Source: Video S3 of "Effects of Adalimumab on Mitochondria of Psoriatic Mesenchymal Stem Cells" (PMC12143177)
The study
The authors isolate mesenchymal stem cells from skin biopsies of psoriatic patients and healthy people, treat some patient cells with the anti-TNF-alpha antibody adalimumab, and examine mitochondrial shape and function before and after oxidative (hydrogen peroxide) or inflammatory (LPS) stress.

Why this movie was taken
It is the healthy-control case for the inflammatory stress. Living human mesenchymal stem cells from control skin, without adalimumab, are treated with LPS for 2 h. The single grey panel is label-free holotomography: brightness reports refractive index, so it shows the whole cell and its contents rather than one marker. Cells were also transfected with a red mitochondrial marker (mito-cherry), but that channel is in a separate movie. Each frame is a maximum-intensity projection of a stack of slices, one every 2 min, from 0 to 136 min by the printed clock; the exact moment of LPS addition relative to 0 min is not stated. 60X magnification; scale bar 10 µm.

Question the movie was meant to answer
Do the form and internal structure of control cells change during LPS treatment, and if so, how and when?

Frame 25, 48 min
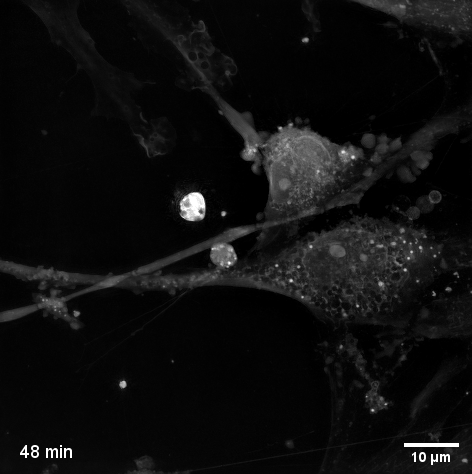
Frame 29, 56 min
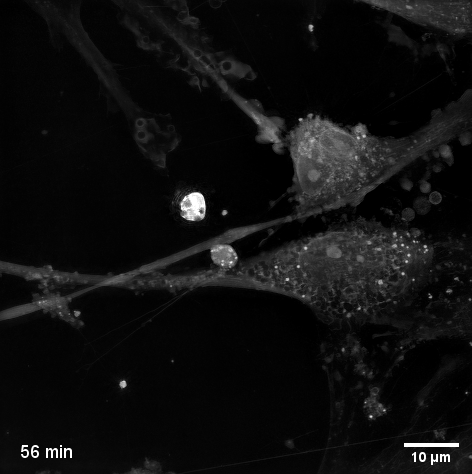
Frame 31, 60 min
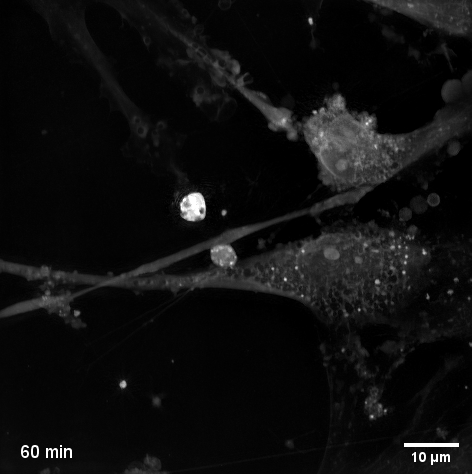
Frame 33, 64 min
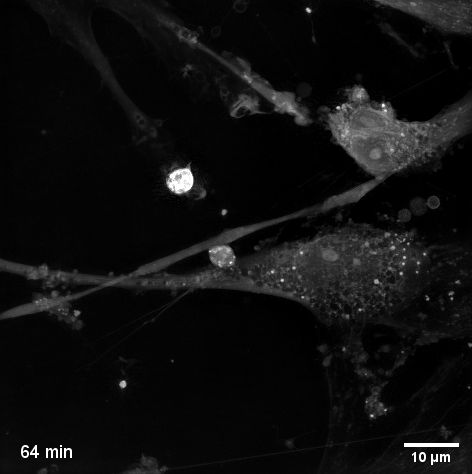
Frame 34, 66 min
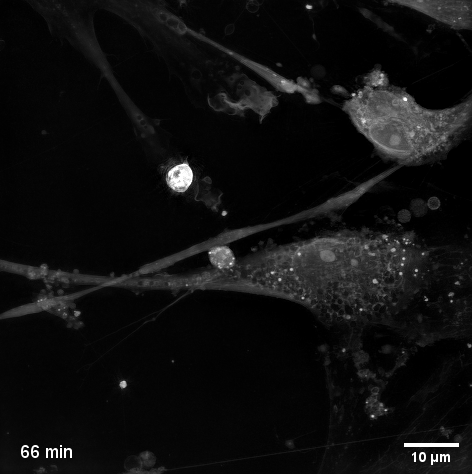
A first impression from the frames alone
The encounter resembles contact inhibition of locomotion. A ruffled sheet, later assigned to the upper-margin cell's second arm, grows along the upper cell's long process from about 34 min. The upper cell then repolarises away (50–56 min) and accelerates to about 2 µm/min. After the tether fails at 74–76 min, the second arm stops advancing and withdraws about 25 µm (84–92 min), while that cell builds fronts elsewhere. Contact, repolarisation away and separation are the known steps of contact inhibition in fibroblast-like cells; applying it here is inference. It would explain the largest shape change without LPS.

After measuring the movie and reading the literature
Cell leaves and snaps its tail; repulsion unproven
In one encounter, a cell pulls away and its long process breaks while another cell's sheet creeps along that process, but the cell had already faced that way before the sheet was visible and the sheet kept advancing, so the images do not show contact repulsion.

What cannot be tested comes first. Deciding whether this is contact inhibition needs contact-free cells, untreated cells, height information and adhesion blocking. None is available, and this is 1 encounter of 1 cell pair. The other 5 movies opened contain no comparable meeting.

What is seen. A ruffled sheet is visible along the upper cell's long process from 28-32 min and proves to belong to the upper-margin cell's second arm. The upper cell pauses, then moves right, reaching 1.7 um/min at 60-68 min. Its process thins at 64-68 min, separates by 70-74 min and recoils out of view. The arm reaches about 36 um at 76 min and has collapsed by 92-96 min.

Why contact inhibition is not supported. The upper cell already had a broad right-hand front from 0 to 22 min. It lost that front and moved back mainly toward the arm, beginning 6-8 min before the sheet was visible. So 1 of its 2 rightward phases precedes visible contact, and the later one is not a new direction. In the only overlap, the arm neither stopped ruffling nor collapsed; it lengthened, and went on for about ten minutes after the process left it. Reviews make paralysis or collapse at the contact a defining step, and note that head-to-side meetings lack the distinct response (PMC4761371). The one other arm followed also withdrew without meeting the upper cell, but it is an imperfect control.

What speaks for the first reader. The second run is two to four times faster than the first and starts about 12 min after the sheet appears. Earlier contact outside the field is possible. One-sided repulsion of the upper cell therefore remains open.

What I withdrew. I first proposed that release of a tether caused the acceleration. The check went against this: speed had reached 1.1-1.8 um/min by 54-62 min, before the process thinned, and the constant distance to an anchor was not specific. Breakage of the process is more likely a late accompaniment of the run than its trigger; that order is measured, the cause is not.

Best reading, about 55%: ordinary run-collapse-run movement along a pre-existing axis, known in other motile cells (PMC3773336), with a neighbouring arm turning over by itself. The source paper does not discuss movement; all four figures were opened, and only Figure 2a shows this field, at its first and last frames. Interest is low.

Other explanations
1. Mutual contact inhibition of locomotion, as proposed (about 15%). For: overlap, pause at 38-46 min, faster departure, recoil on separation; the review describes tension across contacts and repolarisation driving separation. Against: 0 of 1 overlaps shows paralysis or collapse of the arm at contact; the arm follows the departing cell; the geometry is tip on trailing process; the first reversal was toward the arm. The process pivots off the sheet, though a projection cannot prove touch or its absence.

2. One-sided repulsion of the upper cell only (about 15%). For: timing, about 12 min after the sheet appears, and higher speed than before. Against: the same axis was used before the sheet was visible.

3. Release of a tether drives the run (about 10%). For: the process recoils and the fastest step coincides with thinning. Against: the acceleration comes first.

4. LPS or stress response (about 5%, cannot be tested): no untreated movie.

On arm 2's collapse alone: independent arm turnover is favoured because arm 1, which never meets the upper cell, also extends and withdraws (98-122 min); 1 of 1 other arms, but an imperfect control because it carries debris and its tip nears another process.

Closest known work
Nearest: PMC3773336 (opened). Collision assay in neural crest cells. Same: single cells alternate runs with protrusion collapse and reorientation without collision; colliding cells separate. Differs: there polarity switches immediately on contact; here departure lags the visible overlap by over 10 min, and one cycle starts before it.
PMC4761371 (opened). Review: paralysis or collapse at contact, repolarisation, tension, separation; head-to-side meetings lack the distinct response. Same: departure and recoil. Differs: no arm collapse at contact.
PMC2927909 (opened). Review with the same sequence.
PMC5863766 (opened). Rear-driven versus front-driven start of movement in Dictyostelium; no process rupture.
PMC7380942 and PMC7463699: abstracts only.
Left as new: only the particular picture of one cell's sheet extending along another's trailing process before it breaks, n = 1, in skin mesenchymal cells by holotomography. No paper on it was found in the searches made, which were not exhaustive.

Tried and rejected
Tether release as the cause of the run: withdrawn, because acceleration precedes thinning of the process. Constant distance to an anchor as evidence of a tether: withdrawn as weak, since the anchor was nominal, the process moved sideways and an almost opposite direction gave a similar range. Body centroid: replaced by nucleolus because front collapse shifts it. First nucleolus pass: mis-locked in about eleven frames, corrected. Crossed-fibre patch as drift reference: rejected because it moves. Automated arm tips: unstable. Process position at fixed rows: several frames jump to other structures and were ignored. Movie S4 for process ownership: upper cell unlabelled.

